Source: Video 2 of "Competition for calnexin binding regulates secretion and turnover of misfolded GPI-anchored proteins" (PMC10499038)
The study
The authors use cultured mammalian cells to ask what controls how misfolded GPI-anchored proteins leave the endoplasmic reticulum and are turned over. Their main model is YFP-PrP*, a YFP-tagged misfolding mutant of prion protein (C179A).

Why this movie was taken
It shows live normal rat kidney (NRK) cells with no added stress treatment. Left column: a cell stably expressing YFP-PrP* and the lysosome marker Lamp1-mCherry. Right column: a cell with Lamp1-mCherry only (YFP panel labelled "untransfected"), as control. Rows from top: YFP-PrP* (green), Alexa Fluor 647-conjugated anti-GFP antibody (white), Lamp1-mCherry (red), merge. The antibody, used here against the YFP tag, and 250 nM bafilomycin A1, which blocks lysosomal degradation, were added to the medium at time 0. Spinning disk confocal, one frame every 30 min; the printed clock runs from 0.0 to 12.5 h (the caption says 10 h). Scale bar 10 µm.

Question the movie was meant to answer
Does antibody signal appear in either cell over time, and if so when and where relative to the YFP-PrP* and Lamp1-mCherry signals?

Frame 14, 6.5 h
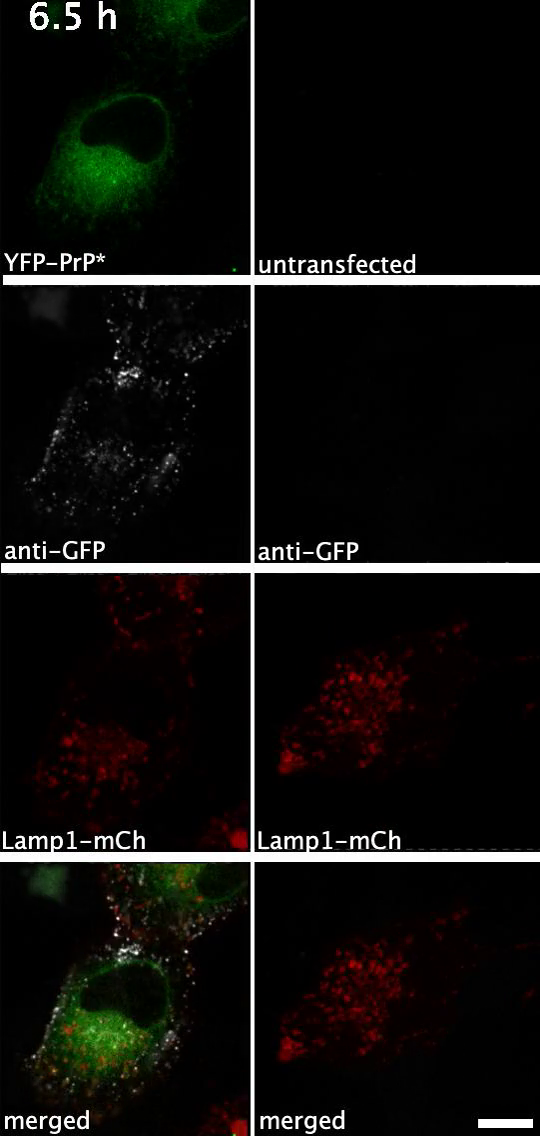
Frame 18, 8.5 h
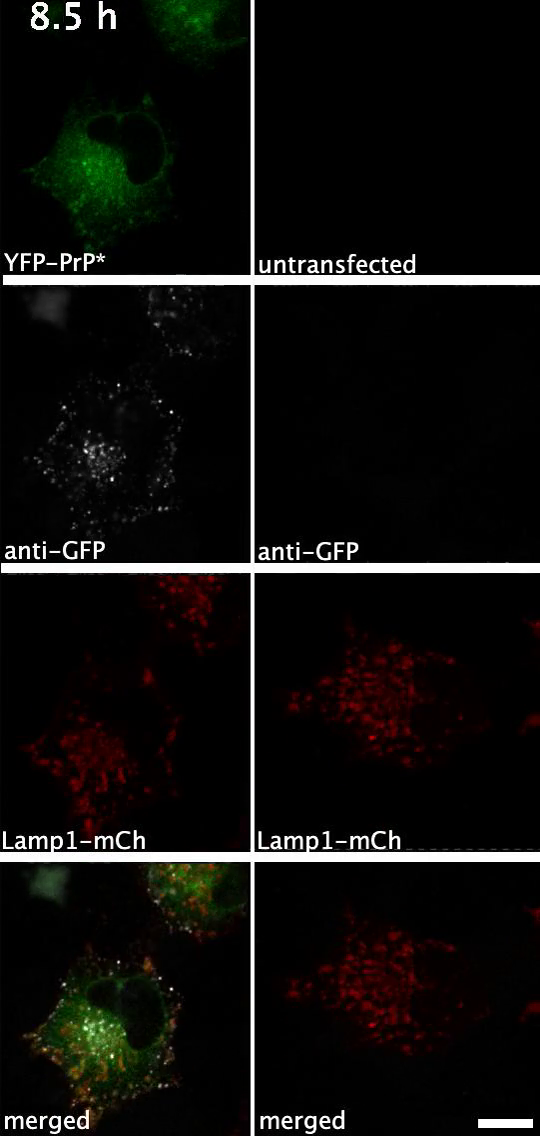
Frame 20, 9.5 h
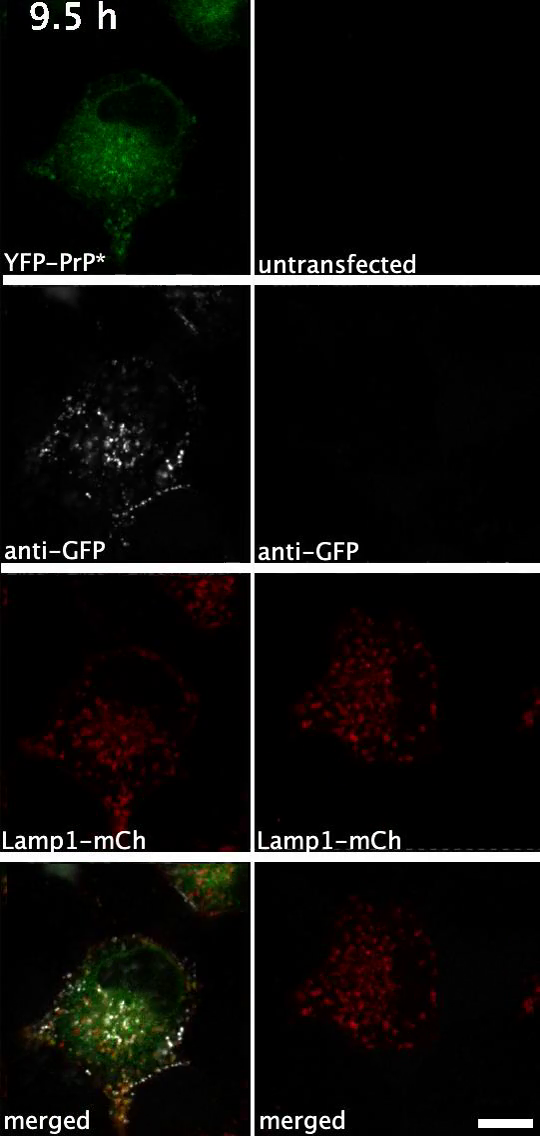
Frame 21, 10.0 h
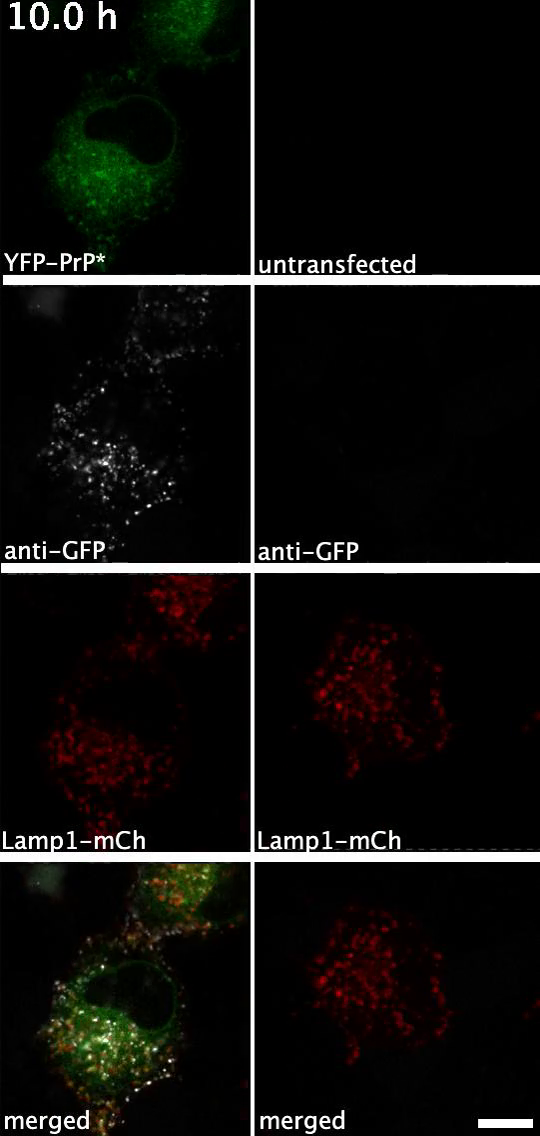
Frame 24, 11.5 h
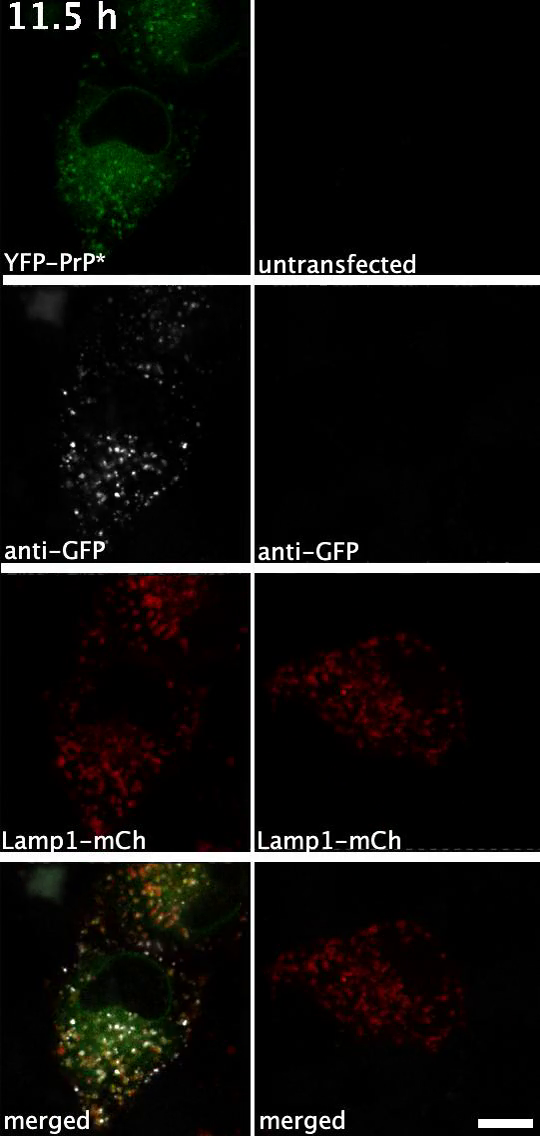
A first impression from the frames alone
Lysosomes fill with YFP-PrP* that carries little antibody, most clearly away from the cell centre. Seen: from about 6.0 h, and strongly in the tail at 9.0-9.5 h and the neighbour at 10.5-12.5 h, Lamp1-mCherry structures contain YFP-PrP* but little antibody, although antibody was in the medium throughout. Known: related cells under acute stress send most GFP-PrP* over the surface. Inference: unstressed cells may send part of the protein to lysosomes without surface exposure (Golgi/TGN to endosome, or ER-phagy). Alternatives are passage too fast for antibody binding, antibody loss or epitope destruction in the lysosome, or cargo delivered before labelling.

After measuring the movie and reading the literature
Lysosomes gain misfolded protein before surface antibody label
In one unstressed rat kidney cell with lysosomal breakdown blocked, lysosomes away from the cell centre held a tagged misfolded prion protein for hours with little of an antibody that marks protein exposed at the surface, but most gained the antibody by the end, so slow or incomplete labelling is a likelier cause than a hidden route.

The decisive tests, a saturating fast probe and an endocytosis block, cannot be run on this movie, so the route is untested. What can be judged is whether antibody-poor lysosomes exist and how they change.

Misfolded GPI-anchored proteins such as PrP* leave the ER for the Golgi and are thought to touch the cell surface before lysosomal destruction. Antibody in the medium should mark exposed molecules. The reader saw lysosomes with YFP-PrP* but little antibody and suggested that some protein skips the surface.

The pattern is partly real, in one main cell. After alignment, I compared Lamp1 objects with surrounding rings. The parental cell shows no YFP in lysosomes. Of outer lysosomes with clear YFP, 13 of 23 had almost no antibody at 4-5.5 h, 25 of 47 at 6-7.5 h, and 9 of 60 at 11.5-12.5 h; inner ones were mostly labelled. Between 4 and 9.5 h, outer YFP ran ahead of antibody (47% versus 18% of final at 6-7.5 h), but no lead is shown at 2-3.5 h. The outward gradient has the same sign in 12 of 14 frames by the strict gate and is significant in 4. The tail is mixed, and the neighbour fails the claim at 10.5-12.5 h.

The gap narrows. The one Video 3 cell behaves likewise, from 31 of 46 to 3 of 29, but without the outward gradient. A fixed surface-free share would more readily persist; a lagging, incomplete label fits better, though it does not by itself explain the gradient. The probe was 0.4 µg/ml of a rabbit antibody, by my estimate 2.7 nM, which ordinarily needs minutes to tens of minutes to bind. The nearest study, PMC6541436, used a faster nanobody saturating above 10 nM; at least 85% of stressed-cell PrP* passed the surface, and unstressed cells took up nanobody more slowly.

A surface-free minority is not excluded. Other PrP mutants reach acidic compartments without the surface or by autophagy; autophagy was excluded for PrP* under stress. The idea is at most a new case of a known kind; only lysosome-level timing and place are left as new.

The source paper prints this cell in Fig. 6B, where antibody-poor tail structures can be seen, but the passages read give no ratio or efficiency. No supplement covers Fig. 6. The practical caution: in this cell the assay supports surface access but cannot measure what fraction takes that route.

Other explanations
1. Part of the protein goes from Golgi/TGN to lysosomes without surface exposure; about 15%. For: outer objects at 4-7.5 h hold clear YFP with antibody no commoner than in nearby rings (25/47 low vs ring 0.55 at 6-7.5 h); other PrP mutants are reported to do this; the >=85% surface figure is from stressed cells and leaves a minority. Against: the pool shrinks to 9/60; unstressed PrP* also takes up nanobody, TMED10-dependently.

2. ER-phagy or other autophagy; about 2%. For: T182A PrP reaches lysosomes Golgi-independently. Against: under stress, bafilomycin and 3-methyladenine evidence excluded autophagy for PrP* delivery. That was not tested here in unstressed cells.

3. Cargo already past the surface, or in endosomes or lysosomes, at time 0; about 5% as the whole cause, plausible as an early contribution. For: bafilomycin alone gives lysosomal YFP in Fig. 4G. Against: outer YFP excess rises from 4.0 to 14.4 after 4 h.

4. Antibody loss, dye loss or epitope damage in lysosomes; about 4%. Against: antibody rises under bafilomycin; nanobody dye was stable for 3 h in HEK cells. Not tested for this IgG.

5. Imaging artefact as the whole effect; about 4%. Against: alignment, zero parental YFP, ring controls. Motion between channels and ER texture do inflate the absolute antibody-low fraction.

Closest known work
Nearest: PMC6541436 (opened). Same PrP* C179A with a GFP tag and extracellular anti-GFP nanobody; >=85% reaches the surface under thapsigargin, unstressed surface access about 6-fold slower. Differs: HEK cells, fast saturating probe, bulk flow cytometry, and no bypass fraction for unstressed cells in the passages read. What is left as new: only the per-lysosome timing and place of antibody-poor cargo, in one cell.
PMC2691595 (opened): nearest for the bypass idea. Immature misfolded H187R and related mutants leave the ER, do not reach the surface and go to acidic compartments. Different mutants, no antibody feeding.
PMC4121523 (opened): same YFP-PrP* NRK model; unstressed surface access (data not shown), lysosomal build-up, autophagy excluded under stress.
PMC3877647 (opened): T182A PrP, Golgi-independent autophagic delivery.
PMC12052135 (opened): same AF647 anti-GFP uptake readout, 90 min with thapsigargin.
PMC13409885 (opened): review; PrP* via plasma membrane, yeast Gas1* from Golgi to endosomes.

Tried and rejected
Bleed-through of Lamp1-mCherry into YFP: rejected.
Panel misalignment: measured and corrected.
Counting YFP peaks: caught ER texture, so replaced by Lamp1 objects with rings and a strict YFP gate.
Per-frame zones: too few objects.
Neighbour as an antibody-poor cell at 10.5-12.5 h: rejected. It is antibody-low at 8-9.5 h (0.63), but its YFP excess is then only 2.0±0.9.

Results against my reading: no YFP lead at 2-3.5 h; strict-gate outer antibody-low share at 1.5-3.5 h (8/23) is lower than at 4-5.5 h (13/23), so the decline is not monotonic from the start; inner zone shows little lag at 6-7.5 h (YFP 40%, antibody 31% of final); gradient significant in only 4 of 14 frames by the strict gate; V3 shows no outward gradient, and its loose-gate fraction rises slightly at the end (0.14 to 0.19).

Detection check: the same measure reads bright antibody in inner lysosomes (median 80-84 at 10-12.5 h).
Not testable here: saturation, dwell time, endocytosis block, autophagy loss, cell-to-cell variation.

